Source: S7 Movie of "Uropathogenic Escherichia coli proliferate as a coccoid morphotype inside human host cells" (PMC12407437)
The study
The authors infect cultured human bladder epithelial cells (PD07i) with the uropathogenic E. coli strain UTI89 and use live fluorescence microscopy to follow bacterial shape, division proteins and DNA, comparing bacteria inside and outside the host cells.

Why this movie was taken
It is the extracellular comparison for the work on chromosomes and division. It shows UTI89 outside host cells, before gentamicin is added. HupA-RFP marks the DNA (nucleoid); FtsZ-mNeonGreen marks FtsZ, the division protein that forms a ring (Z-ring) at the division site. There are three panels of the same field. The right panel is the merge, HupA-RFP magenta and FtsZ green. The caption says left is HupA-RFP and middle is FtsZ, but judged against the merge colours the frames look swapped: left FtsZ, middle HupA-RFP. HILO illumination; live imaging in this study was at 37 °C. 8 frames, printed clock 0 to 35 min (about 5 min apart if evenly spaced). Scale bar 4 µm.

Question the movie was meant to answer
In extracellular bacteria, how do the position and changes of the FtsZ signal relate in time to the arrangement of the DNA?

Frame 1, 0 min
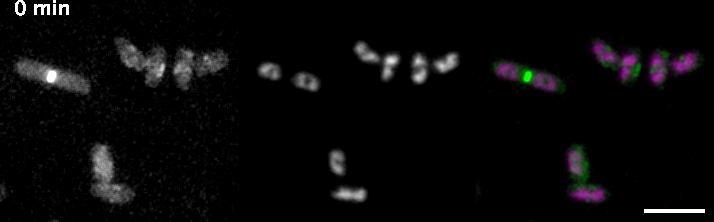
These extracellular UTI89 cells must divide without cutting their DNA. HupA-RFP, a fusion to a subunit of the DNA-binding protein HU, shows the nucleoid, while FtsZ-mNeonGreen shows where FtsZ, a tubulin relative, is free or polymerised. In E. coli generally, FtsZ filaments gather at midcell into a Z-ring that recruits the septum-building machinery; the Min system keeps the ring off the poles, and SlmA-mediated nucleoid occlusion discourages it over unsegregated DNA, except near the replication terminus, where SlmA sites are absent (PMC4396457). The movie asks how ring assembly and loss are timed against chromosome separation, as a baseline for bacteria inside bladder cells.

The seven cells are at different cycle stages. The longest, about 5 µm, is late in its cycle: its two nucleoids are fully apart, and FtsZ is concentrated in the DNA-free gap at midcell. That focus, about 0.8 µm across, looks narrower than the cell, so the ring is probably already constricting, with a remaining FtsZ pool diffuse along the cell. The six shorter cells, roughly 2–2.5 µm, have patchy FtsZ without a clear ring and one nucleoid mass each; they are probably early in their cycle. The two in the middle of the cluster, lying side by side, already have extra FtsZ around the waist of a two-lobed nucleoid. Early segregation and FtsZ gathering therefore coexist here, though a single frame cannot establish which came first.

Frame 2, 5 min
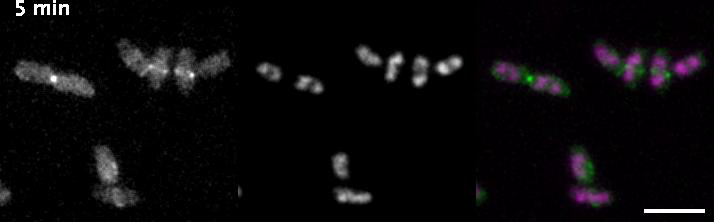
The long cell is closing its division site and releasing FtsZ as it does so. Its midcell signal has shrunk from a short bar to a small, dimmer point, still in the DNA-free gap, and the cell outline is now pinched there. Total FtsZ in the cell falls less than 10% while the ring loses over a third of its signal, so subunits are probably returning to the cytoplasm as the septum narrows. The frames do not show whether the daughters have sealed. The nucleoid in one future daughter is now clearly two-lobed, so chromosome segregation seems to be advancing before this division is visibly finished.

In the shorter cells, FtsZ is gathering over DNA that has not yet parted. The two middle clustered cells now show spots on both sides of the waist between their nucleoid lobes, probably early Z-ring assemblies. In the lower cell of the lower pair, FtsZ is about 1.6 times denser at midcell than beside it, although HupA there is still nearly as strong as in the lobes. FtsZ may thus begin assembling before DNA visibly thins, possibly around the terminus region. The upper cell of that pair has only a weak spot along its side, too little to call a ring.

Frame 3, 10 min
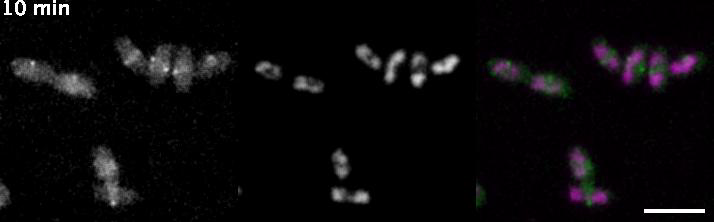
The long cell has dismantled its Z-ring: the bright midcell point is gone within about 5 min, leaving a waist of about 0.85 µm in the DNA-free gap between two well-separated nucleoids. FtsZ is now spread through both halves at almost the same total as before, and both daughters already hold about 1.4 times more of it around their own middles, with an edge spot in one. Subunits released from the old site are probably feeding these new gatherings, although neither is a ring yet. In E. coli, FtsZ assemblies at midcell persist until shortly before daughter cells separate (PMC9426451), so the loss fits a division close to completion but does not prove sealing.

The lower cell of the lower pair gives the clearest coupling so far. Its nucleoid has resolved into two lobes joined by a thin HupA bridge, and the FtsZ already gathering there has become a band in that gap with a spot at the cell edge. FtsZ was enriched here before the DNA thinned, so ring assembly probably does not wait for a gap.

The clustered cell nearest the daughters shows faint facing spots beside a notch in its nucleoid. The two middle cells still show shifting waist spots without a stable band, so all these assemblies remain tentative.

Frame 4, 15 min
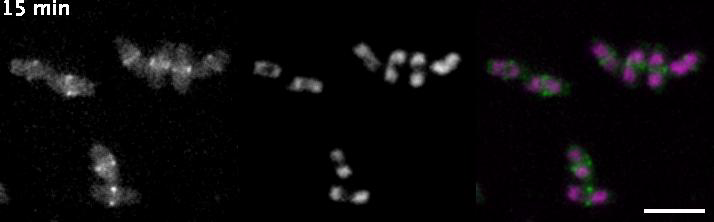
Several cells are now assembling Z-rings at once, each where the DNA is dividing in two. In the upper cell of the lower pair, which had only diffuse FtsZ 5 min ago, two FtsZ spots now face each other across midcell, about 1 µm apart. That is how a ring looks when optical sectioning favours its two edges. Over the same interval its nucleoid condensed into two compact lobes joined by a faint bridge. Its lower neighbour also has spots on both sides of its DNA gap, and the two middle clustered cells show stronger FtsZ at the waist between better-separated lobes. The outer clustered cell nearest the long cell's daughters keeps its faint facing spots; the outer cell at the other end lacks a clear ring.

The more advanced daughter of the long cell has paired edge spots between nucleoid lobes still linked by HupA, within about 5 min of the old ring's disappearance. FtsZ is probably being recycled, with ring assembly starting before segregation is complete. Its sister has only weak spots. The two daughters are no longer quite in line: their nucleoids have begun to offset sideways, by about half a micrometre, so the waist between them may be giving way.

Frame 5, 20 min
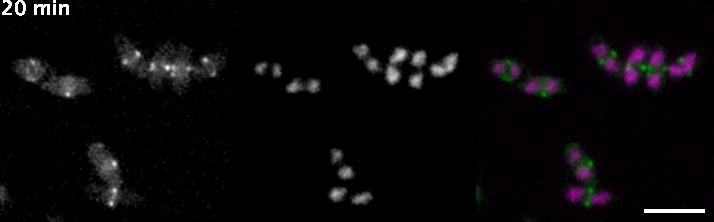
The long cell's daughters are now sliding past one another, which suggests that their division is finished. Their nucleoids, in line 10 min ago, are offset sideways by about 1 µm and the cell outlines have separated. E. coli daughters on agar also slide alongside each other just after fission (PMC2818839). Sealing itself cannot be seen here, but a rigid shared envelope would resist this. Both daughters have also resolved their DNA into two compact lobes, the slower one catching up with FtsZ around its gap.

The outer clustered cells have strengthened their FtsZ at midcell. In the one nearest the daughters, the faint facing spots have brightened, flanking two nucleoid lobes with a thin link. At the opposite end, the other outer cell has new facing spots although its HupA mass is only notched, which again shows FtsZ gathering before the DNA parts. The two middle cells together show a row of foci across their waists, probably the edges of two neighbouring rings.

Rings are still unsettled: the more advanced daughter and the upper cell of the lower pair each keep a strong spot on only one side. FtsZ filaments treadmill in E. coli generally, so these are probably immature, patchy rings, although a slight focus change could hide one edge.

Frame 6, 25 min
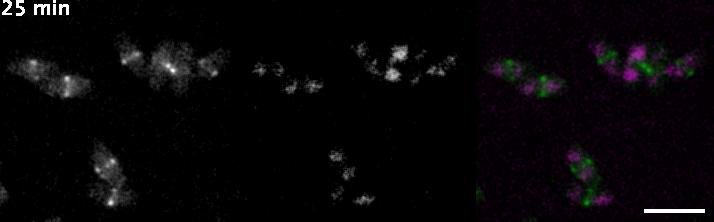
The cells are consolidating patchy FtsZ into more complete Z-rings. In the more advanced daughter of the long cell, the one-sided spot has become a band across midcell, in the gap between its two nucleoid lobes. The upper cell of the lower pair again has FtsZ on both edges. This supports the earlier idea of immature rings, with filaments probably still redistributing around the circumference. The two middle clustered cells share a brighter FtsZ streak where their waists meet, which cannot be assigned to one cell.

HupA-RFP dims and turns ragged in nearly every cell at once, while FtsZ stays visible. Simultaneous DNA loss is implausible, so this probably reflects weaker red-channel detection, although why one middle cell stays bright is unclear. That cell still has a faint bridge between its lobes beside gathered FtsZ; elsewhere, a missing bridge cannot be taken as completed segregation. No new ring has clearly constricted.

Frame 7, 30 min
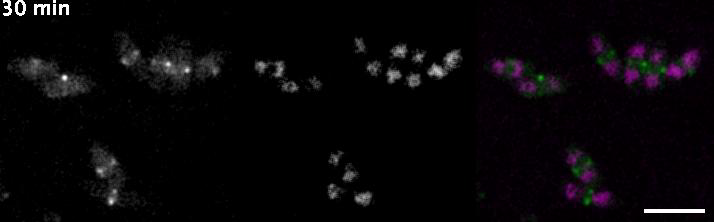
The cells have largely finished pulling their nucleoids apart, while most Z-rings remain open. HupA-RFP has partly recovered, to roughly 70% of its level at 20 min, which supports the earlier reading that its dimming was a detection problem and not DNA loss. Most cells now show two compact HupA masses, and the middle clustered cell that had a faint bridge has lost it while its lobes stay bright, so its separation looks real. The outer cell farthest from the long cell's daughters lags, its two lobes still touching and its FtsZ weak.

FtsZ remains in the DNA gaps. Both lower cells keep paired spots across midcell, but in the lower one they have drawn closer, from about 0.9 µm at 15 min to 0.7 µm, while the upper cell's pair stays about 1 µm apart. The lower cell, which cleared its DNA first, may be starting to constrict. The streak between the middle cells has resolved into separate foci; the two brightest sit too far apart for one ring and probably mark one edge of each neighbour's ring. In the more advanced daughter, FtsZ has collapsed from a band to one bright spot. That could be early constriction, but the spot lies toward one edge, so an uneven ring or focus shift is equally plausible.

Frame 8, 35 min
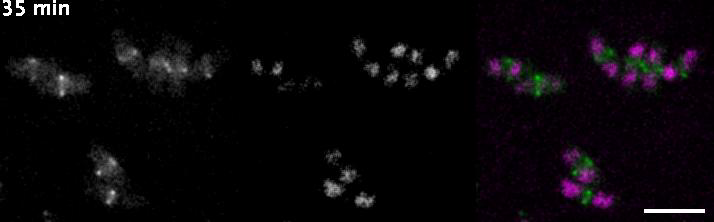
The cells end the movie with segregated nucleoids and Z-rings that are mostly still open. In the outer clustered cell that lagged, the two HupA lobes now stand apart, with an FtsZ spot at one edge of the new gap. The lower cell of the lower pair is the exception: its two FtsZ foci, about 0.9 µm apart at 15 min, are now about 0.65 µm apart and nearly merged in a wide DNA-free gap, so this ring has probably begun to constrict. Its upper neighbour's foci remain 1.0–1.2 µm apart.

The more advanced daughter again carries FtsZ across midcell, as two aligned foci about 1 µm apart, the same spacing as at 15 min. This argues against the early constriction suggested at 30 min and favours an uneven ring or focus shift. Its HupA is faint and ragged while FtsZ stays clear, more likely a detection or focus effect than DNA loss.

Overall, FtsZ gathers as the nucleoid splits, often while HupA still spans midcell, and persists in the cleared gap. Only the original long cell visibly lost its ring, after its DNA had separated, and its daughters then slid out of line.

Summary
Extracellular UTI89 coordinates division with chromosome segregation by gathering FtsZ where the nucleoid is splitting. At 0 min one long cell held a midcell Z-ring between two separate nucleoids, while six short cells had patchy FtsZ over single, often lobed nucleoids, already denser at the waist in two of them. The long cell's FtsZ signal shrank by 5 min and was gone by 10 min, leaving a waist of about 0.85 µm. Between 10 and 20 min the daughters slid about 1 µm sideways past each other, which suggests that division had finished, although sealing itself was not visible.

Total FtsZ in that cell stayed nearly constant as the ring vanished, so the subunits probably spread through both daughters and entered new assemblies. From 0 to 20 min FtsZ gathered near midcell in the short cells and daughters, as edge spots or paired foci, while nucleoids resolved into two lobes. Foci brightened, weakened and became one-sided between frames, so these rings were probably immature. By 35 min all these cells had two distinct HupA masses with FtsZ in the gap. One ring, in the lower cell of the lower pair, drew in from about 0.9 to 0.65 µm between 15 and 35 min and was probably starting to constrict; the other rings that could be measured did not narrow. HupA dimming at 25 min, only partly reversed later, was probably a detection problem.

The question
The movie answers this partly. FtsZ gathers at midcell as the DNA splits and often before HupA has cleared: at 5 min the lower cell of the lower pair has FtsZ about 1.6-fold denser at midcell while HupA there is still about 90% of its lobes, and at 20 min an outer clustered cell has facing FtsZ spots with HupA at about 70%. HupA then falls to near zero at midcell, and FtsZ persists in the gap through 35 min. Nucleoid lobing can also precede a visible ring, as in the upper cell of the lower pair at 10–15 min, so full separation is not needed for assembly, but early lobing may be. Ring loss after DNA separation is seen once, in the long cell at 0–10 min. Five-minute spacing, few cells, crowding, optical blur and unstable HupA signal prevent exact ordering, and no new ring is followed from assembly to loss.

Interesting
1. The long cell lengthens from about 5.2 to 5.9 µm in 10 min; afterwards the daughters' joint span falls to about 5 µm because they slide alongside each other, not because growth stopped. If sustained, that rate would double length in roughly an hour. I am moderately sure of the early elongation, which rests on three frames, and unsure about later growth. Membrane-dye length tracking of each daughter at several light doses would test whether growth continues under imaging.

2. Most new assemblies persist for at least 15 min without clear constriction. This need not mean stress: in E. coli in glucose-casamino acid medium, FtsN, whose arrival roughly coincides with constriction, followed a persistent Z-ring by about 21 min, and by about 39 min in slower growth (PMC9426451). The one ring that seems to narrow belongs to the cell whose DNA cleared first, so rings may constrict in the order their DNA clears. Confidence is low, from one narrowing ring. Longer imaging with labelled FtsN and a fluorescent D-amino acid would test it.

3. The long cell's daughters gather FtsZ at their own middles by the same frame in which the old ring is gone, and one already had a two-lobed nucleoid before that. Subunit release may limit the next ring's timing. This is a guess from one lineage; photoconvertible FtsZ could trace old subunits, and varying FtsZ levels could test whether supply sets the delay.

